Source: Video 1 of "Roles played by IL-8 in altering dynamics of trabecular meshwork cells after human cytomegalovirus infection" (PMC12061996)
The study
The authors culture human trabecular meshwork cells, from the tissue through which fluid drains out of the eye, and test how infection with human cytomegalovirus (strain TB40/E) and two chemokines, IL-8 and CCL2, affect them.

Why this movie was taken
It belongs to the live-imaging tests of cell behaviour. The frames are labelled CCL2, so these are taken to be cells exposed to CCL2 (10 ng/ml) without virus; the shared caption also covers infected and IL-8-treated cells, and whether other conditions appear mid-file is unsure. Cells sit on fibronectin-coated plates and are stained live with SiR-actin (red, reports actin). Widefield fluorescence microscope, 37°C, 5% CO2, imaged for up to 24 h. Single panel in the frames seen. A counter at lower left runs from 0 to 25; its unit is not printed (possibly hours). Scale bar 50 µm.

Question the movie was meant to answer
How do the position, shape and actin-stained edges of the cells behave over time in the presence of CCL2?

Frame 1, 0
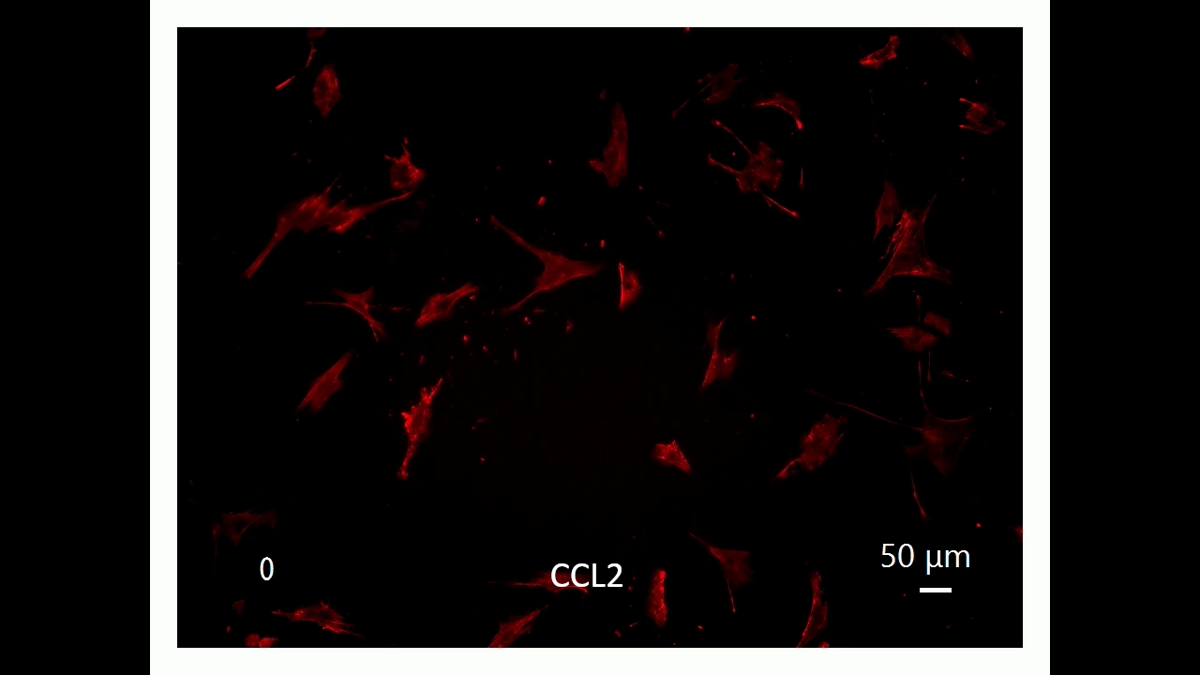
Trabecular meshwork cells line the beams and channels through which aqueous humour leaves the eye. They are contractile and phagocytic, and in other work relaxing their actin-myosin system makes outflow easier while stiffening it raises resistance. Here they sit on fibronectin, which integrins grip, so actin polymerisation can push edges forward and myosin can pull the rear along. SiR-actin binds filamentous actin, so it reports where that machinery is assembled. CCL2 classically signals through CCR2, a G-protein-coupled receptor that can drive Rho-family GTPases and motility. Without a known gradient, the experiment tests whether CCL2 alters how much cells move and reshape, more than whether it steers them.

At the start, the cells are sparse, attached and spread, with room to migrate. Many are spindle-shaped or multi-armed, and the three-armed cell's inward-curving sides between its arms suggest tension held between adhesions. Lengthwise actin bundles, probably stress fibres, run through several cell bodies, while others concentrate actin along one edge or in bright, knobbly margins. Long thin processes could be trailing tails or exploratory extensions. The small actin-positive specks between cells may be shed fragments. Long axes point in many directions, so no shared heading is evident, and one frame cannot show movement.

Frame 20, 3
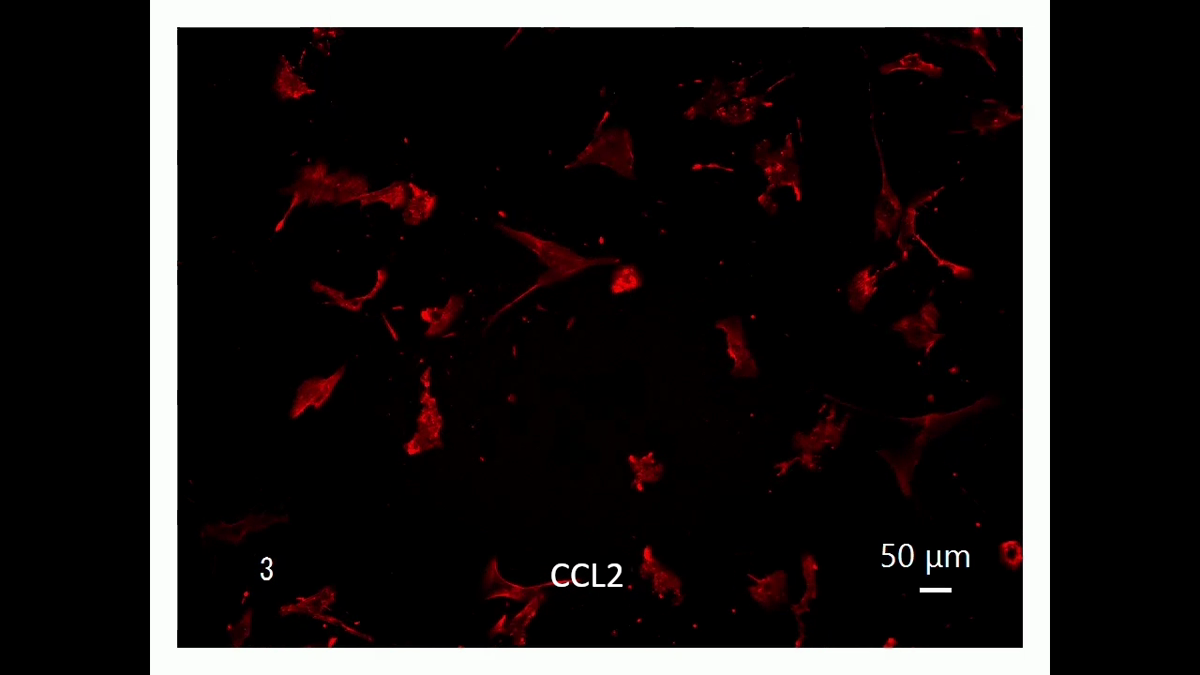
The cells are remodelling actin and adhesions faster than they are travelling: most change outline markedly yet stay within about a cell length of their start, with no common heading. The three-armed cell holds its tensed form, and one arm now reaches its compact neighbour. The small branched cell to its left thinned a process into a strand and then separated from it, leaving an actin-positive rod behind. A similar rod lies where the multi-armed cell upper right lost an arm. Probably myosin pulled the bodies away while integrins still gripped fibronectin, so the tails snapped; in other live imaging of trabecular meshwork cells, cleaved filopodial tips leave actin-rich vesicles behind (PMC7693753). This strengthens the shed-fragment reading of the specks.

Elsewhere, spindle cells shorten into compact bodies with bright, knobbly margins, suggesting cortical contraction, ruffling or blebbing. The large upper-left cell pulled in its long tail mainly late in the interval. In the companion movie of cells in medium alone, cells also pull in processes and turn knobbly over the same clocks, so CCL2 is not needed for this; light stress, SiR-actin's filament stabilisation or ordinary culture behaviour could be enough.

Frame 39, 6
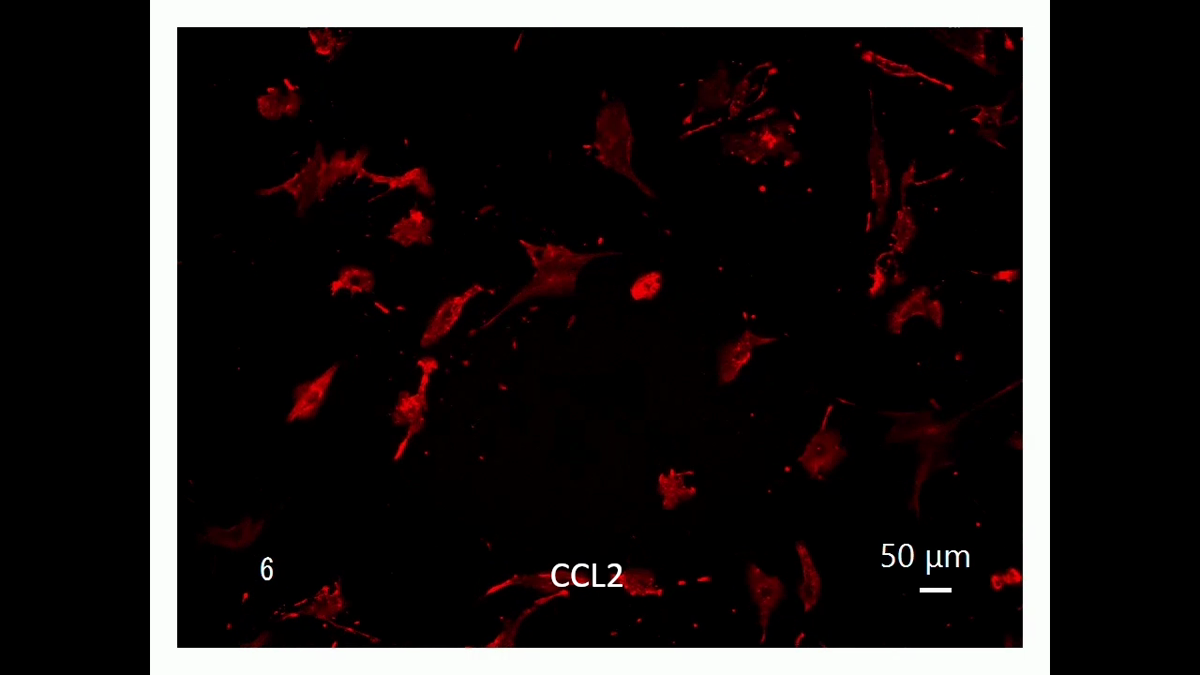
The cells keep switching between stretched and compact states, and they still mostly reshape in place. The three-armed cell loses its balanced tension: its body broadens without travelling while the upper-left arm thins and shortens step by step, leaving a short, actin-edged stub. Probably adhesions at that arm failed under myosin pull while the other two held. Its compact neighbour separates from it, ending as a smooth, bright oval.

Compaction is not one-way. The cell with the bright rim below and left of it stretches into a spindle, which argues against it being irreversibly injured. The triangular upper-centre cell swaps its processes, growing a tail on the opposite side.

I should soften the earlier snapping claim: the small branched cell reconnected with, or was still joined to, its rod before withdrawing into a compact body and leaving it behind. No shared heading appears, and CCL2's contribution remains untested here.

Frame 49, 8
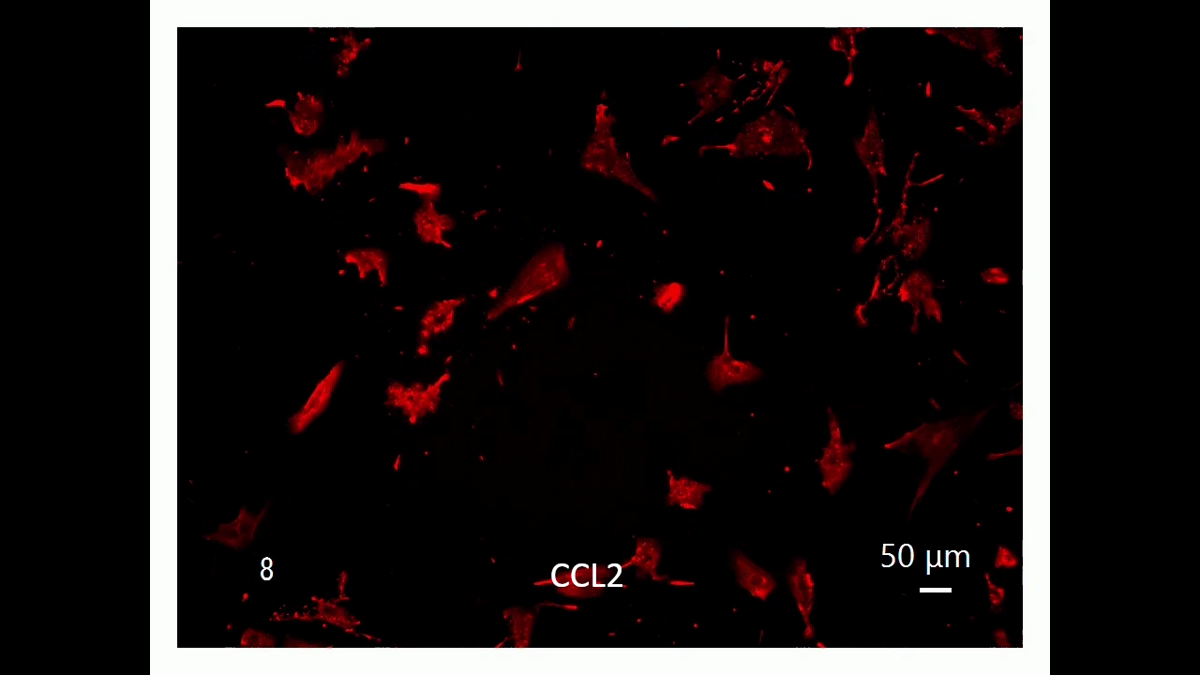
The three-armed cell has converted its competing arms into a single front-rear axis. By clock 7 the right arm and upper-left stub are gone, leaving a wedge with a broad, actin-edged side opposite one tail. By clock 8 the tail has shortened, but the broad side has not advanced and its bright actin edge has faded. Probably the rear is contracting without sustained protrusion in front, so the cell is polarised but not yet clearly migrating.

The large upper-left cell draws its right extension into a strand, then separates from an actin-rich rod, which supports tail detachment, though the rod could be a small neighbour. Two cells below pull in their processes and become knobbly. Others re-extend: the ragged upper-right cell spreads into a triangle, and the right-centre cell compacts, then shows a thin, straight process.

The bright oval shifts about 40 µm while staying rounded, perhaps crawling or loosely attached. No shared heading emerges.

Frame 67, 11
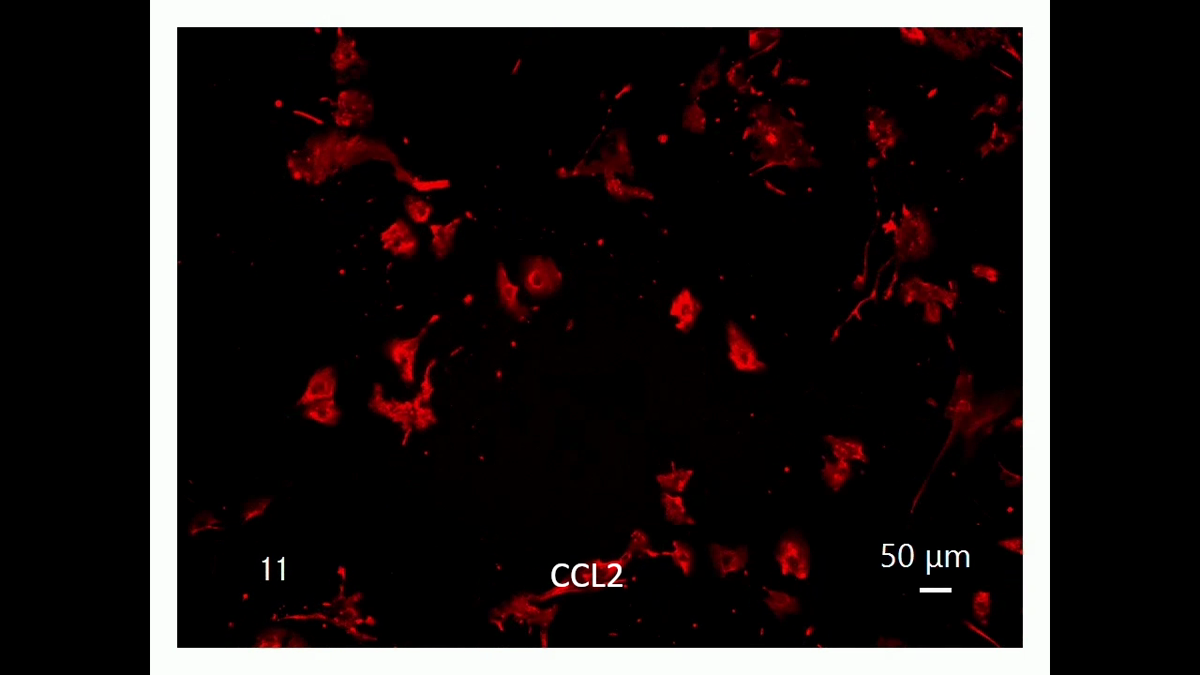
Several cells are now dividing: they retract, round up, split and respread. The former three-armed cell is still a wedge at clock 9, a compact, two-lobed body with dense actin at clock 10, and two separate, flattening cells at clock 11. The bright spindle at far left, a different cell from the bright-rimmed one that re-extended earlier, compacts by clock 9 and becomes an apposed pair by clock 10. Similar pairs appear in at least five other places, including a star-shaped cell at lower right, which first becomes a smooth sphere and is a pair by clock 11. Probably RhoA-driven cortical actomyosin rounds each cell, a contractile ring pinches it, and integrin adhesions then let the daughters spread; no DNA marker confirms mitosis.

This revises my clock 8 reading: the three-armed cell's retraction more likely led into division than migration. Not all rounding ends this way, since the bright oval respreads as one cell.

The upper-left cell grows an arm back to its rod, which kept changing shape, so the rod may be a living fragment or small cell. Cells in medium alone also round into spheres and become pairs over these clocks, so CCL2 is not required for division here.

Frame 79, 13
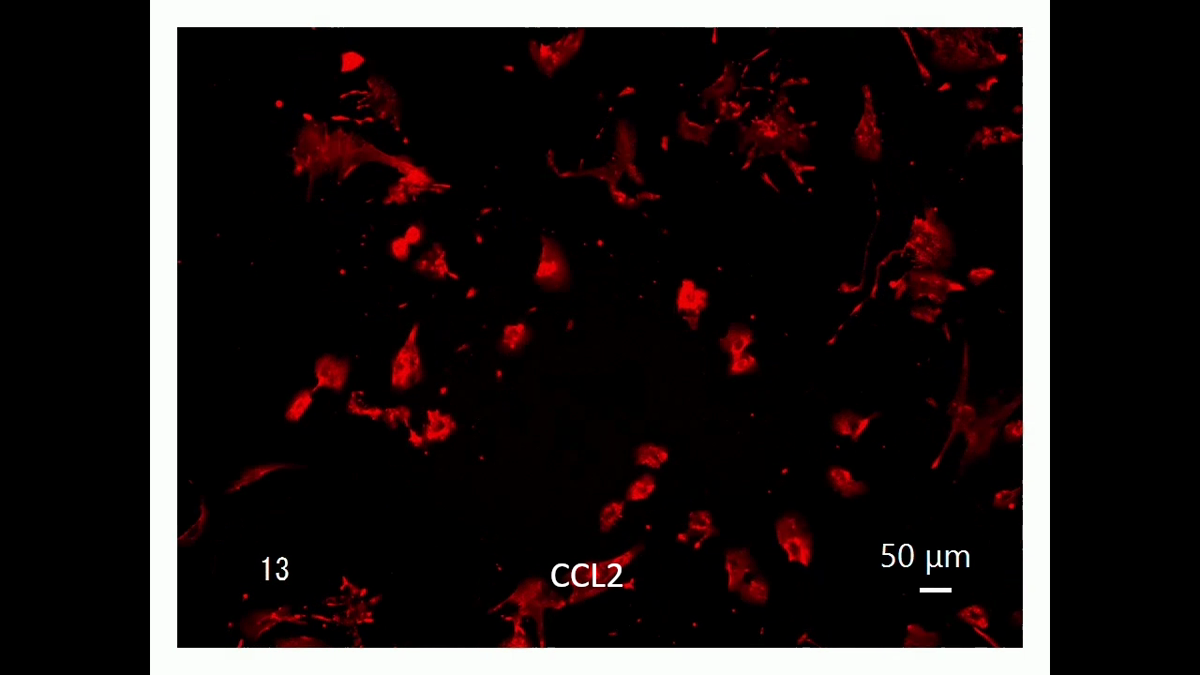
The daughter cells are now moving apart, turning division into dispersal. The two from the former three-armed cell go from about 60 to roughly 130 µm apart. The lower one crawls away with a long straight process trailing toward where it began by clock 12, then is compact without it by clock 13; its sister becomes a wedge with no such tail. This fits adhesion-held rear tension followed by retraction, and it is the clearest travel so far. The apposed pair at left separates but keeps a thin strand, which could be a cytokinetic bridge or a retraction fibre, and the right-hand pair from the lower-right sphere also parts. Pairs part along different axes, suggesting local separation, perhaps by contact repulsion, rather than a CCL2-guided heading.

New divisions are also under way. Below the large upper-left cell, a neighbour goes from flat and square to a smooth, actin-bright two-lobed body, probably cytokinesis. The right-centre cell, still single and compacting brightly at clock 12, now has two lobes joined at a narrow waist, so it is probably dividing too. The large cell's arm now overlaps a small neighbour at the rod.

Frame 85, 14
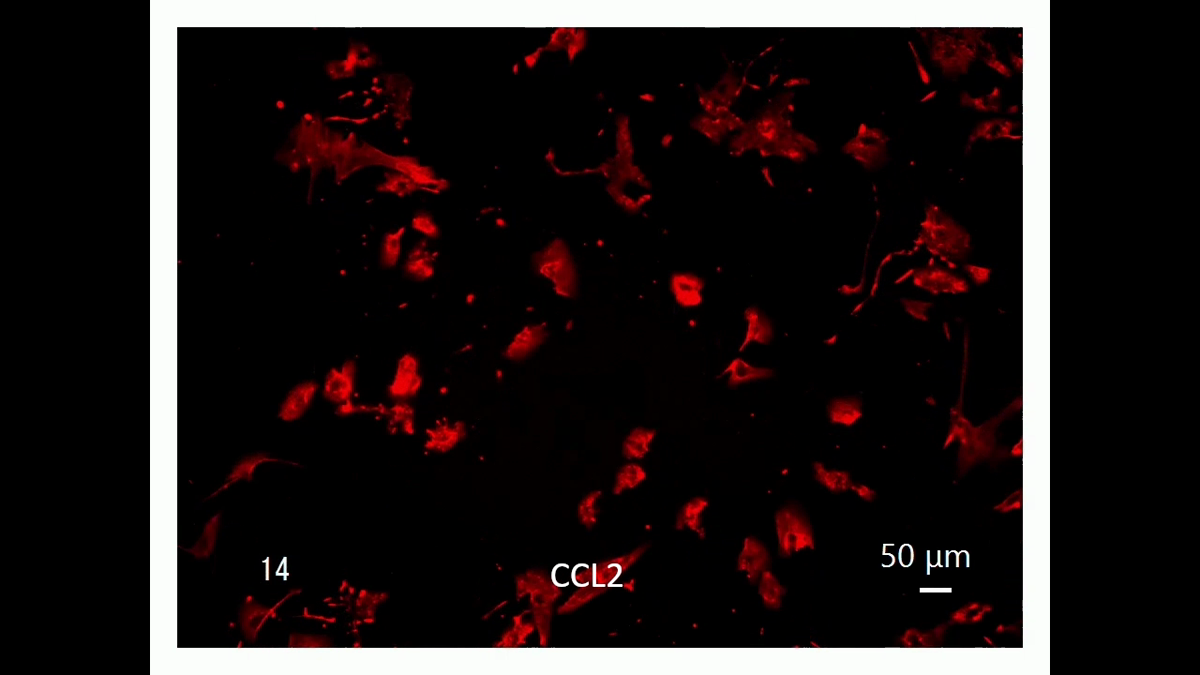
Cytokinesis now looks complete in several places. The smooth, two-lobed body below the large upper-left cell has become two separate, flatter, less bright cells, as expected when a contractile ring finishes pinching and integrins let the daughters respread. The right-centre cell has resolved into two cells with pointed processes about 70 µm apart, so its two lobes were most likely daughters being cleaved. Near the top, above the large upper-left cell, a smooth bright body has given way to two knobbly lobes still in contact, probably another division. The left pair has lost its connecting strand.

Dispersal is uneven. The former three-armed cell's daughters stay about 130 µm apart and spread or elongate instead. The three-cell row near the centre shifts leftward, its lowest member by roughly 40 µm, while neighbouring specks stay put, so this is real crawling; one short row is not evidence of guidance.

The bright cell upper right of centre loses its short tail, and a speck remains where the tip was, which supports shedding by adhesion-held tails. The ragged upper-right cell exchanges many of its thin arms for a broader, flatter margin.

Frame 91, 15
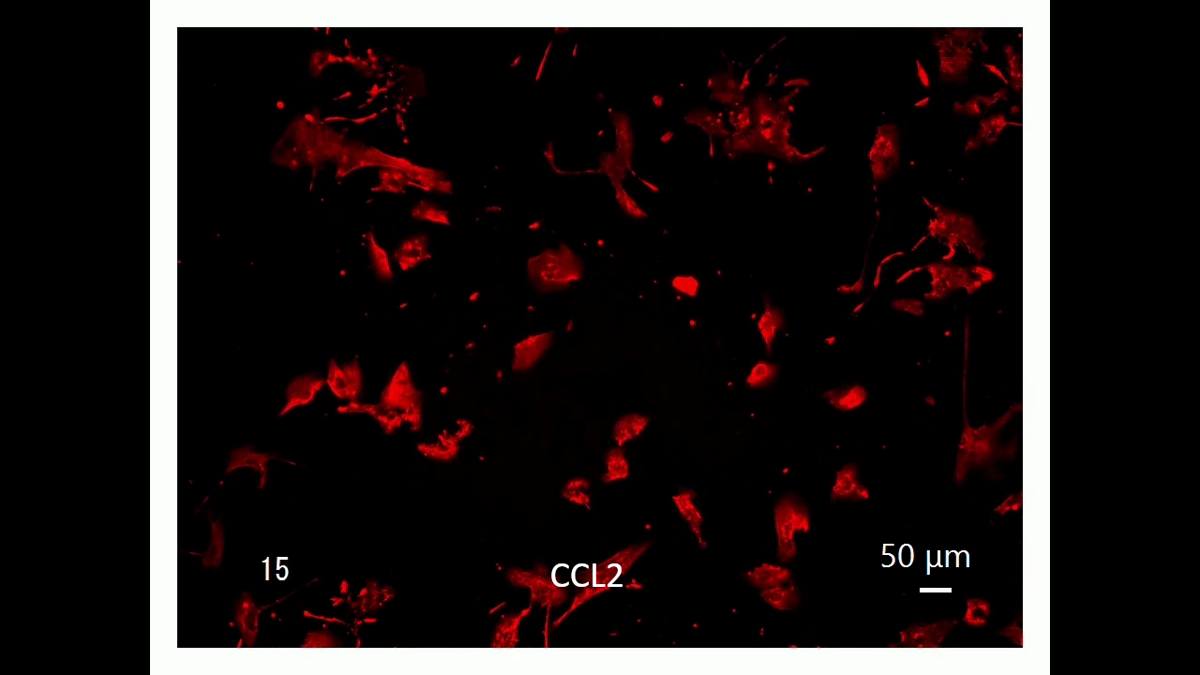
The cells continue their post-division dispersal, but each crawls on its own course and some come back together. The three-cell row near the centre moves again by roughly 25 µm, now more upward than leftward while nearby specks stay fixed. This turning trajectory supports persistent local crawling over a fixed CCL2-guided heading. The right-centre daughters shift 20 to 35 µm right; the lower one withdraws its pointed processes into a smooth oval, probably because myosin contraction releases its adhesions, while the upper one keeps a short tail. Dispersal also reverses: the neighbouring pair at lower right now touches along a broad side, and the left pair meets tip to tip, so contact does not always end in separation.

The cell beside the long beaded strand at upper right shifts about 30 µm and now ends in a tail on that strand, perhaps reusing an old adhesion track. At the top, a cell leaves view and thin straight rods remain, probably retraction fibres.

The bright cell upper right of centre tightens into a small, smooth body. That could be mitotic rounding or simple contraction, and no split is visible yet.

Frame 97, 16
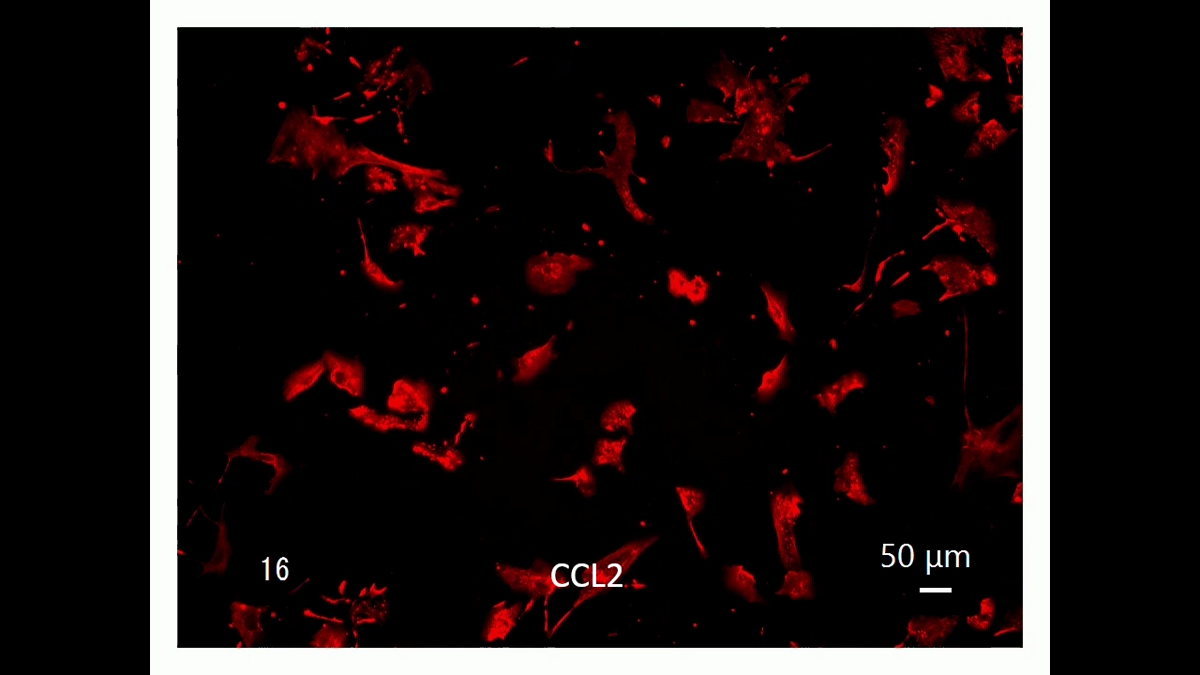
The bright cell upper right of centre was probably in mitosis, not merely contracting: its smooth, compact body has become two apposed, actin-rich lobes with ruffled margins and a narrow waist. This fits cytokinesis and early respreading, though full separation is not yet visible.

Elsewhere, cells are restoring adhesion and polarity. The right-centre daughters become spindles, including the smooth oval, so its rounding was reversible, and their centres move from about 75 to 105 µm apart. The touching pair at lower right parts to roughly 85 µm, so that broad contact was brief; the left pair instead stays in tip-to-tip contact while both cells reshape. Local encounters therefore have mixed outcomes.

The three-cell row keeps crawling by about 20 to 25 µm, mainly upward; its lowest member extends a pointed process sideways. Just to its right, a cell gathers into a triangular body as its rear thins into a straight tail with a nearly fixed tip, probably myosin contraction against a persistent adhesion. No shared heading emerges.

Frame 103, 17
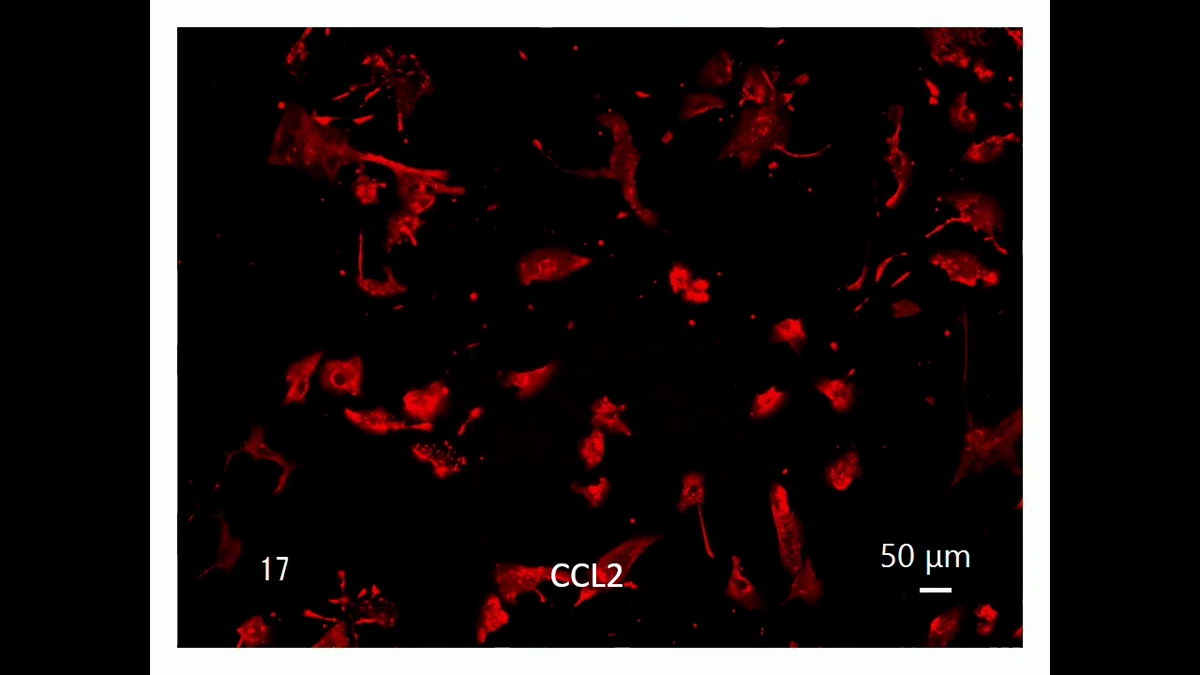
The cells are trading adhesion length for contractile compaction again. The right-centre daughters lose their spindle shape and each shifts about 35 to 40 µm downward as a short, ruffled body; their polarity was temporary, but their shared step is not a field-wide heading. The three-cell row now breaks step: its middle member moves about 30 µm leftward, while the lowest shortens its leftward process and moves oppositely, which weakens any reading of collective migration.

Beside that row, the tailed cell's body moves away from a nearly fixed tip, so its tail lengthens and straightens, supporting an adhesion holding the rear. The dividing cell's lobes are better separated by a cleft but still touch, so cytokinesis is probably late yet unproven as complete. The left pair loosens to a narrow gap after touching at clocks 15 and 16.

The smaller bodies now standing clear of the ragged upper-right cell can be followed back to a pair that formed beside it at clocks 9 and 10. They are probably daughters that had crowded against it, so that group was several cells rather than one cell breaking up.

